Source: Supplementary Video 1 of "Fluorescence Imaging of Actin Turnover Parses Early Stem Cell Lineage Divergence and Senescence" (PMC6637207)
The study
The authors label live human bone-marrow-derived mesenchymal stem cells with SiR-actin, a cell-permeable probe that fluoresces when bound to filamentous actin (F-actin) and is about 100-fold dimmer when released. They use time-lapse imaging of the probe signal to follow actin turnover under different culture conditions.

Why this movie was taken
It compares cells in two media. Cells were stained overnight with 100 nM SiR-actin in basal medium; the probe was then removed, the test medium added and the same fields imaged repeatedly on a confocal microscope (10x objective). Left panel, BA: basal growth medium. Right panel, AD: adipogenic (fat-cell-inducing) medium, which is basal medium plus dexamethasone, insulin, isobutyl-methylxanthine and indomethacin. Green is taken to be the SiR-actin signal, shown in false colour. The printed clock runs from 0 to 780 min; the frame interval is not stated. No scale bar is visible in the frames seen.

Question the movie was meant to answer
How does the SiR-actin signal behave over time after probe removal in each medium, and does it differ between the two?

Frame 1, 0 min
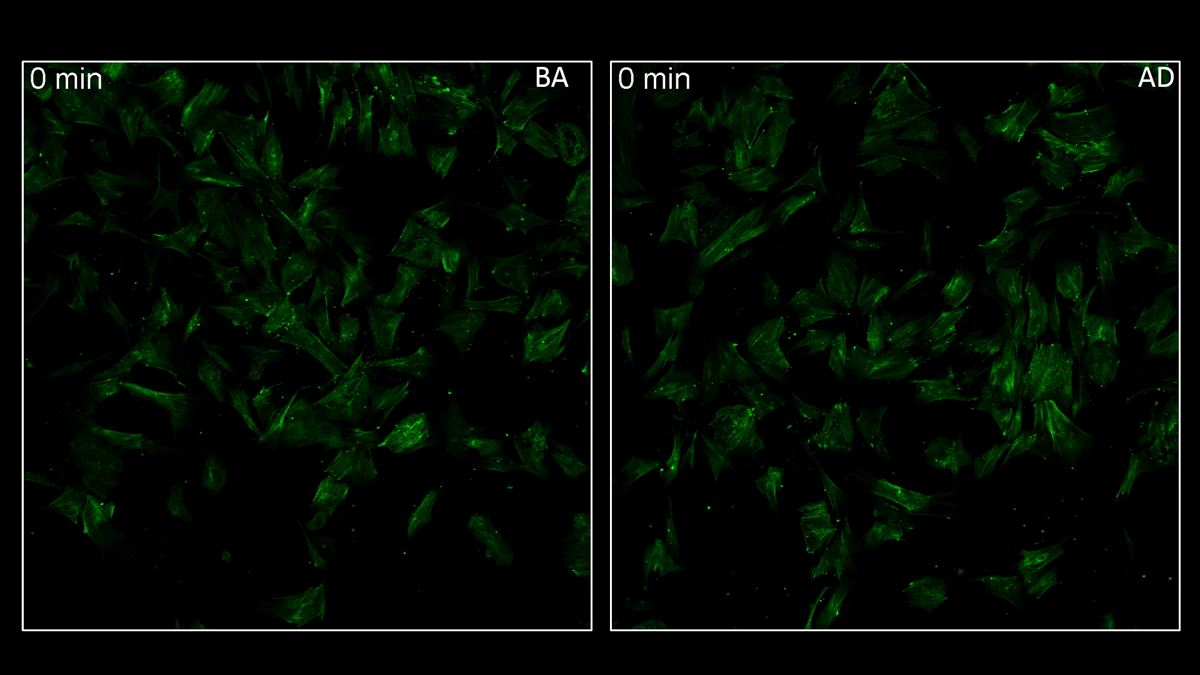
Human mesenchymal stem cells adhere to the dish and pull on it through stress fibres, which are contractile bundles of F-actin and myosin II anchored at focal adhesions. The filaments in these bundles constantly lose and regain subunits. SiR-actin, built on the filament-binding compound jasplakinolide, fluoresces on F-actin and dims when released. With no probe left in the medium, the signal should therefore report how long filaments keep their label, although efflux from the cell, rebinding to new filaments, bleaching and dilution by division can also change it. The probe can itself stabilise filaments, so the turnover rate may not be entirely native.

The adipogenic cocktail is the perturbation: dexamethasone activates the glucocorticoid receptor, and isobutyl-methylxanthine raises cAMP, which in other cells often lowers RhoA activity and loosens stress fibres. In other work, adipogenesis replaces these fibres with cortical actin, usually over days.

At 0 min, both populations are still in the undifferentiated, spread state: spindle-shaped and broad polygonal cells carry parallel stress fibres, with labelling of broadly similar strength in the two media. Cells differ in brightness, probably through F-actin content or probe uptake. Bright puncta on and between cells may be actin-rich foci, debris or probe aggregates. This is the baseline; no medium effect is yet visible.

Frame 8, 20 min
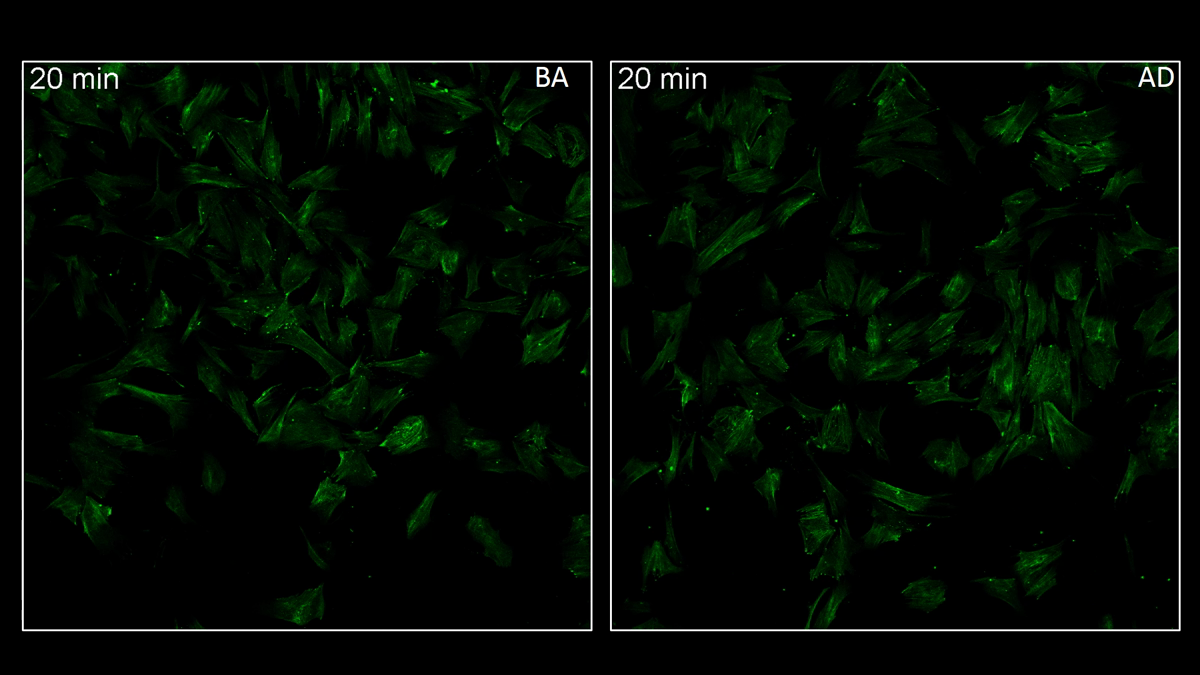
Most cells in both media keep their stress-fibre architecture over these 20 minutes: the same bundles run in the same directions. SiR-actin falls only slightly, by about 8% over the basal field and 5% over the adipogenic one, and the loss of loose debris may account for part of that. Labelled filaments are therefore not lost in bulk on this timescale. Individual subunits could still be exchanging, since released probe can rebind before it leaves the cell.

One cell in adipogenic medium does change quickly. Its spread, fibre-bearing body pulls in within the first 10 minutes to a narrow, brighter form and stays that way. Myosin II contraction after some adhesions let go probably drove this, and the brightening may simply be existing F-actin packed into a thicker cell. As its neighbours remain spread, it is weak evidence for a drug effect.

Several puncta in the cell-free gaps of both cultures vanish by 10 minutes, so those were more likely loose debris or probe aggregates than cellular actin.

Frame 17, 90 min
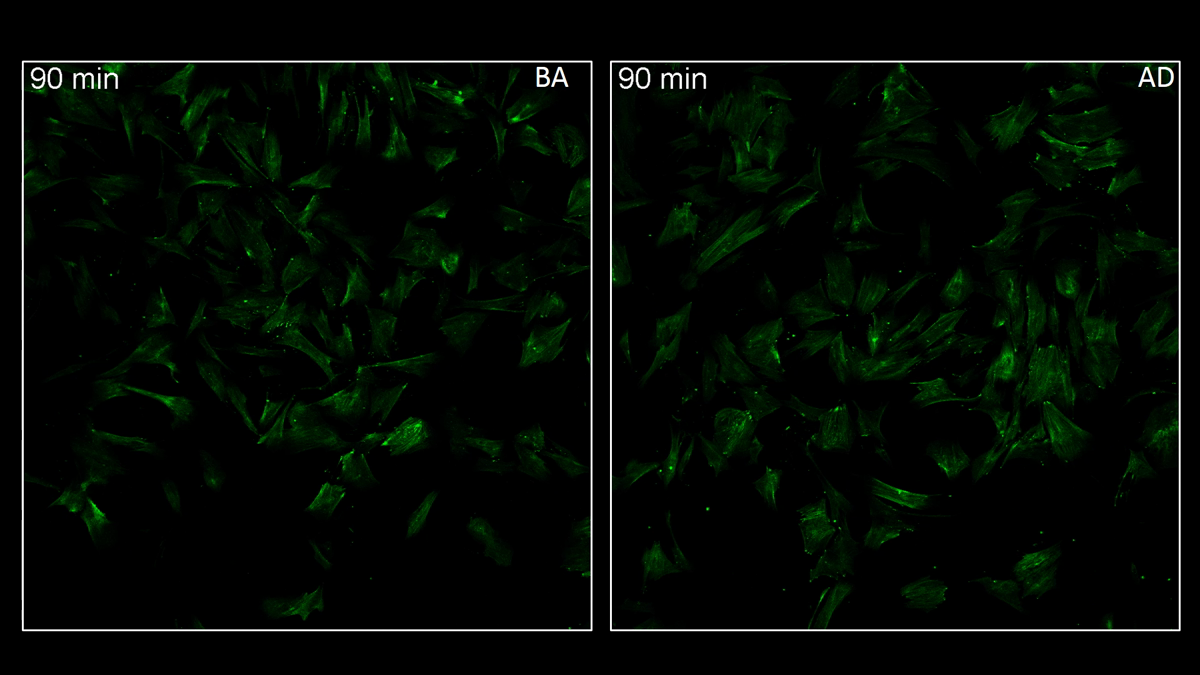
The basal cells are now remodelling their shape more visibly than the adipogenic ones. Several basal cells draw in their margins gradually between 30 and 90 min, leaving narrower bodies and wider gaps. One broad, fibre-bearing cell tapers to a bright-tipped wedge by 90 min. This fits myosin II pulling on stress fibres as some adhesions release, part of ordinary migration. The local brightening is probably existing F-actin gathered into less area, not new filament assembly.

Most adipogenic cells keep their outlines and parallel bundles, so there is no sign yet of the stress-fibre loosening that raised cAMP might cause. Steadier adhesions are one possible reason, but local crowding or field-to-field variation could also explain the difference.

SiR-actin is already leaving the basal cells faster: their field keeps about 73% of its starting signal at 90 min, against 85% in adipogenic medium. The difference is small but holds on average across the regions of each field. It shows faster loss of label, which could come from quicker filament turnover or from released probe leaving the cell sooner.

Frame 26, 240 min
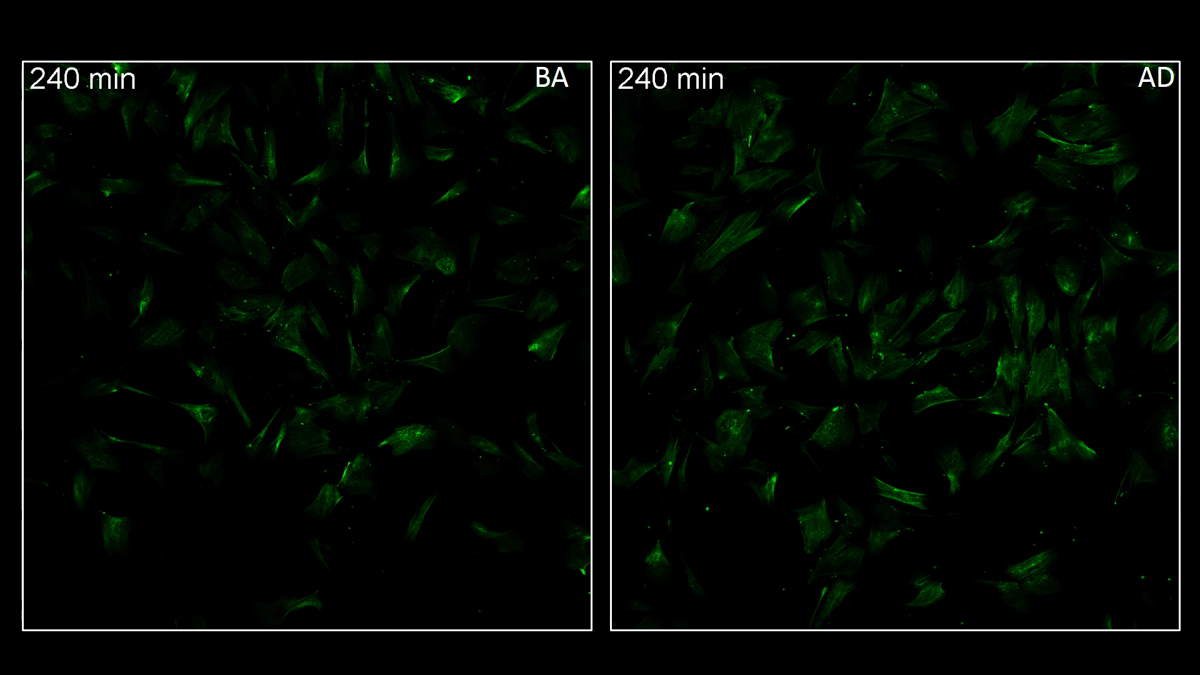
Filaments in the basal cells keep losing their label faster than those in adipogenic medium, and the gap is now plain: about 47% of the starting SiR-actin signal remains, against 71%. The fade is gradual in broad basal cells, some barely visible, while most adipogenic cells keep parallel, well-labelled bundles. Loss follows elapsed time rather than the number of images taken, which were spaced 10, 30 and then 60 min apart, so bleaching is not the main cause. Faster subunit turnover in the basal cells would explain the gap, but so would faster probe export. Export pumps limit SiR-actin labelling in some cells (PMC12684325), and indomethacin blocks MRP-type pumps in other cell lines (PMC2063393).

The basal cells also keep migrating. Several narrow into spindles with bright edges, and one cell advances a fan-shaped front while its trailing tail stretches to a thread. A small, round, intensely labelled body, probably a detached or rounded cell, appears by 120 min and flattens into a pointed form by 240 min. The cell that had tapered to a wedge probably spreads again into a dimmer block, which fits cycles of retraction and respreading.

Adipogenic cells mostly hold position, with still no general stress-fibre loosening.

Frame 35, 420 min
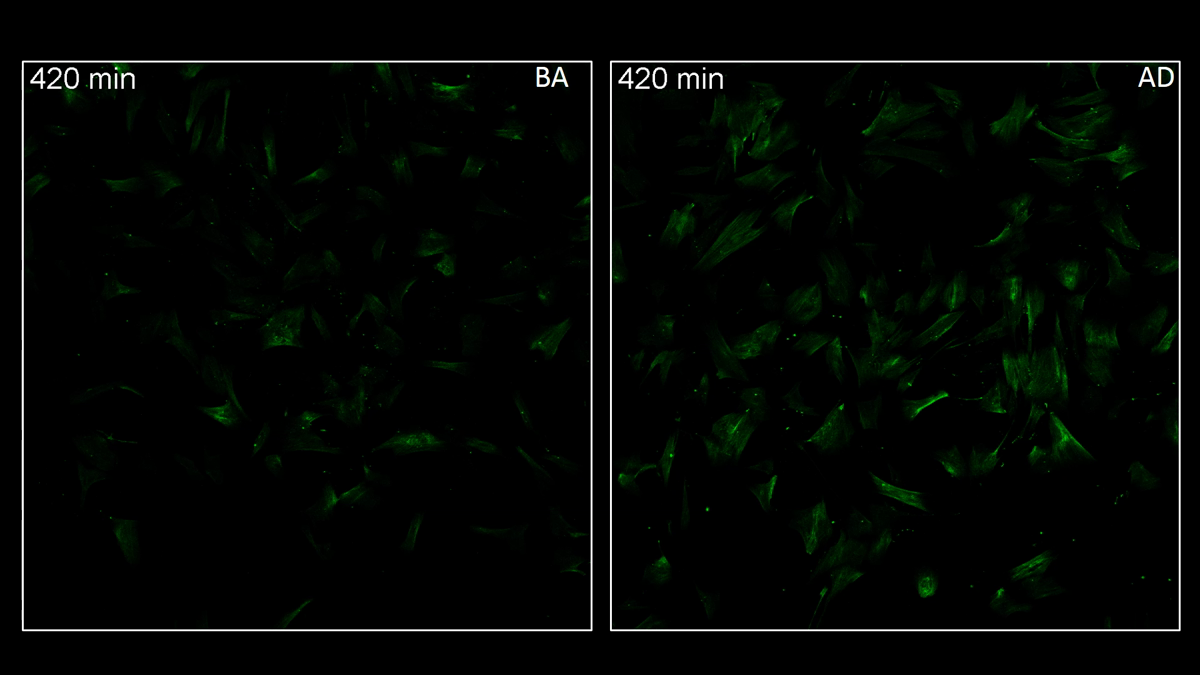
Filaments in the basal cells keep losing SiR-actin gradually, widening the gap with adipogenic medium: about 25% of the starting signal remains at 420 min, against 57%. Many broad basal cells are faint outlines, while most adipogenic cells still show parallel, labelled bundles. The fading basal cells largely stay spread, so they probably still have actin networks, increasingly rebuilt from unlabelled filaments. Compact basal cells stay brighter, perhaps because their actin is concentrated or turns over more slowly. Different probe efflux is still not excluded.

Migration continues in basal medium, and some cells leave pieces behind. The fan-fronted cell's tail, already drawn to a thread, parts by 300 min; the body pulls in to a triangle while the anchored end stays in place as a short labelled strand. A nearby cell leaves a similar strand. The rear adhesions therefore held there, and the tail probably broke under myosin II tension. A neighbouring cell draws in its extension by 360 min, forming a block with a bright lower margin. Such remodelling may speed filament turnover, but cells that barely move fade too.

Adipogenic cells mostly hold their places. One spread cell draws in to a compact, rounded form by 360 min and is still compact at 420 min. Mitotic rounding or partial detachment could explain this; a single cell is not evidence of differentiation.

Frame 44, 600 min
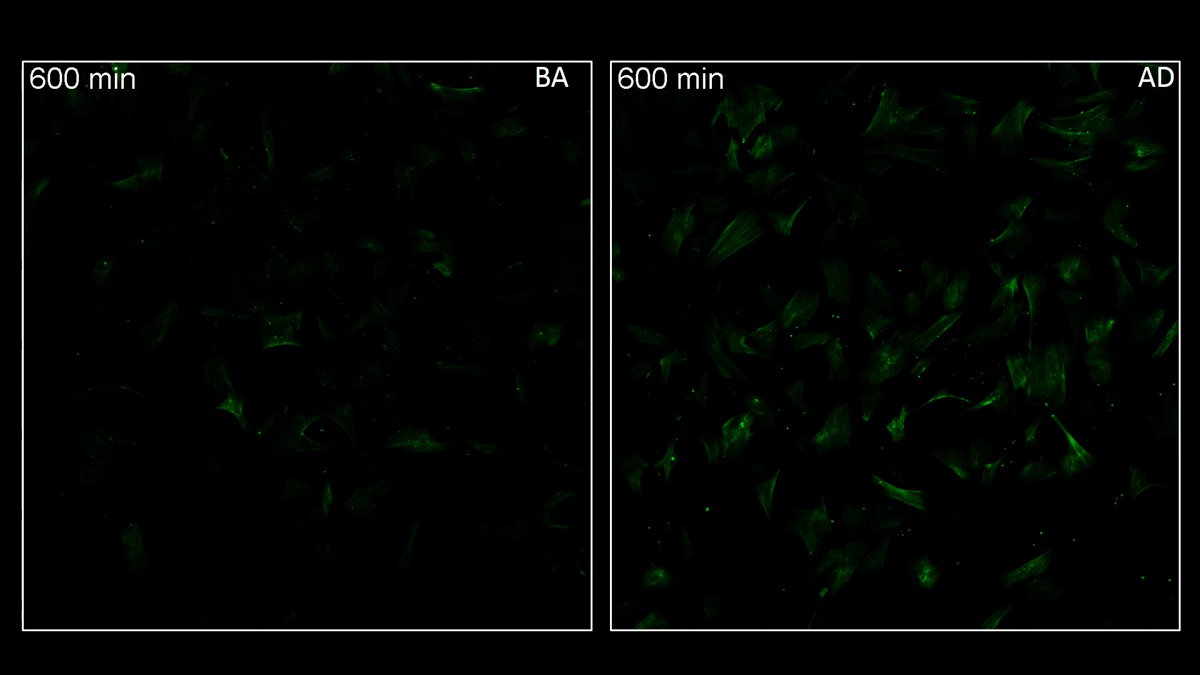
Filaments in the basal cells have now lost most of their label, with about 15% of the starting SiR-actin signal left. Adipogenic cells have lost more than half of theirs, keeping about 46%, yet many still carry visible parallel bundles. In basal medium, SiR-actin persists mainly in a few compact cells and along tensed edges, such as the inward-curved lower margin of the block-shaped cell. Slower filament turnover in adipogenic medium fits this, but reduced probe efflux would preserve signal just as well.

That retention does not require immobile cells. One adipogenic cell loses a long extension between 480 and 540 min: the body recoils and bunches its F-actin into a bright mass that then dims, while a labelled strand stays along the neighbour where the tail had lain, so the tail probably tore. A triangular cell narrows into a cone drawn from a fixed tip. By 480 min a bright spindle has given way to a separate body and a small bright remnant; by 600 min a thin, arched strand joins them, probably a stretched tail, although two cells parting is possible. Myosin II pulling against remaining adhesions could explain these changes.

The rounded adipogenic cell becomes more angular without a visible daughter pair, making partial detachment and reattachment likelier than mitosis.

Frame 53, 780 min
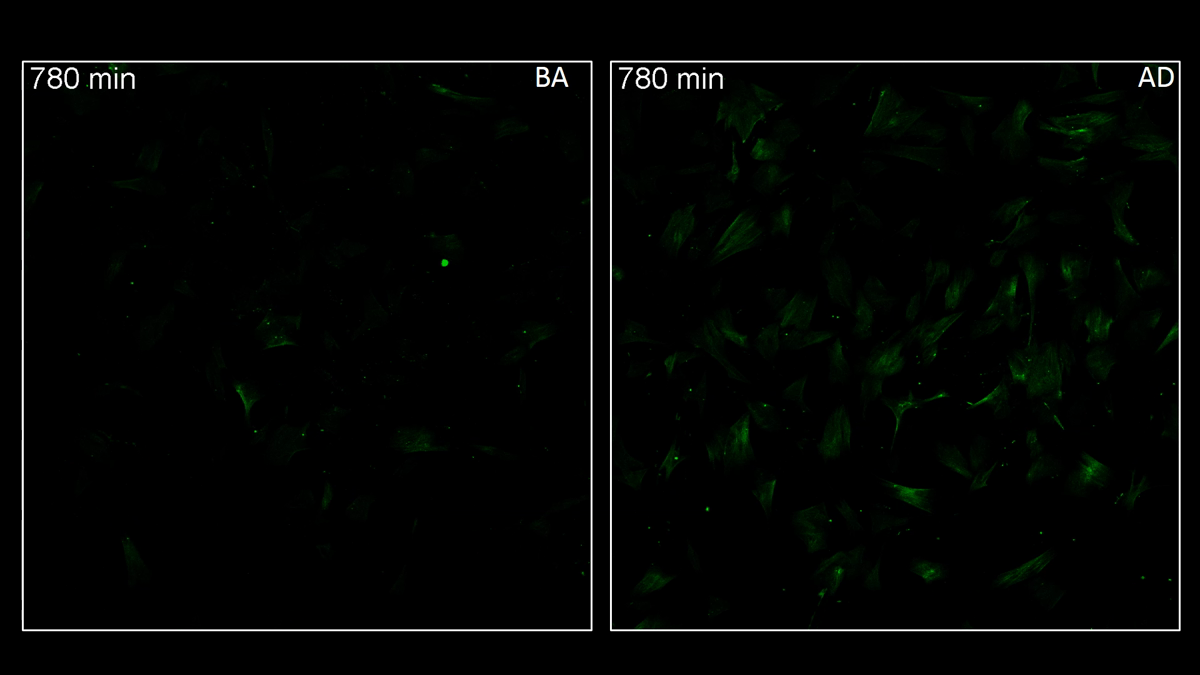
Filaments in the basal cells are now nearly cleared of SiR-actin, at about 10% of the starting signal. Adipogenic cells are clearly dimmer too, at about 38%, but many keep labelled parallel bundles. Over 13 hours the basal signal halves roughly every 3.5 hours and the adipogenic signal every 9, while spread cells remain in both media. Slower filament turnover in adipogenic medium would explain this, but reduced probe efflux would too, and stress fibres show no general loss.

One basal cell collapses by 660 min into a small, intense sphere and stays round to 780 min. Its remaining labelled F-actin is probably just compacted; two hours without daughters favours detachment or death over division.

The adipogenic cone-shaped cell recoils by 660 min, leaving a short labelled sliver near its old anchor. Its tail probably tore under myosin II tension while the adhesion held. The body brightens as it bunches, then respreads by 720 min with fibres still labelled. Nearby, a compact cell extends into a branched form beside the arched strand, so adipogenic cells can reshape without rapidly losing label.

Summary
Mesenchymal stem cells grip the dish through stress fibres, whose actin filaments are continually dismantled and rebuilt. With no fresh SiR-actin supplied, replaced filaments should go dark unless released probe rebinds. At 0 min, both cultures carry similarly labelled parallel bundles. The basal cells lose label faster from early on: about 73% of the signal remains at 90 min, against 85% in adipogenic medium; 47% against 71% at 240 min; 15% against 46% at 600 min; and 10% against 38% at 780 min. What remains in basal medium sits mainly in compact cells and along tensed edges. Adipogenic cells therefore lose well over half their label, but many keep visible bundles throughout, so the cAMP-raising drug in the cocktail causes no general loss of stress fibres within 13 hours. Cells in both media retract and respread, probably under myosin II tension, and some tear off anchored tails; basal cells change shape earlier and more widely. Slower filament turnover in adipogenic medium could explain the retention, but so could slower probe export, and the movie cannot separate them.

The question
The movie answers the descriptive question clearly: SiR-actin falls gradually in both media, but much faster and further in basal medium, halving roughly every 3.5 hours against 9. Loss follows elapsed time even though imaging intervals change from 10 to 60 min, so bleaching is not the main cause. It only partly answers whether actin turnover differs. SiR-actin is exported by pumps in some cells (PMC12684325), and indomethacin blocks MRP-type pumps (PMC2063393). The paper's second movie, in which label builds up from dark, adds to this doubt: the adipogenic field is already more than twice as bright by 120 min and about 3.6 times by 780 min. Slower loss of bound label alone would not readily give so early a lead; greater probe retention or more F-actin would, although cell coverage may also differ. There is one field per medium, and the figures come from display intensities, so the rates are approximate. The movie does not show differentiation.

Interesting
1. Adipogenic cells reshape without losing label. The cone-shaped cell recoils by 660 min, then respreads with labelled fibres, so it may reuse old filaments. Confidence: moderate for the event, low for reuse. Test: follow photoconverted actin through recoil, with and without myosin II inhibition.

2. Basal cells keep label longest in compact bodies and inward-curved edges (600 min). Tension may stabilise those filaments, or actin may simply be packed into thicker cells. Confidence: moderate for the pattern, low for the cause. Test: z-stacks normalised to total F-actin by phalloidin, and photobleaching recovery of tagged actin at edges versus cell interior.

3. The media separate measurably within about 90 min, long before fat cells usually form. This points to a fast drug effect, perhaps pump block by indomethacin or raised cAMP, rather than a result of differentiation. Confidence: moderate for the timing, low for the cause. Test: give each component alone, add an efflux inhibitor such as verapamil to both media, and measure turnover by photobleaching recovery of tagged actin without the probe.

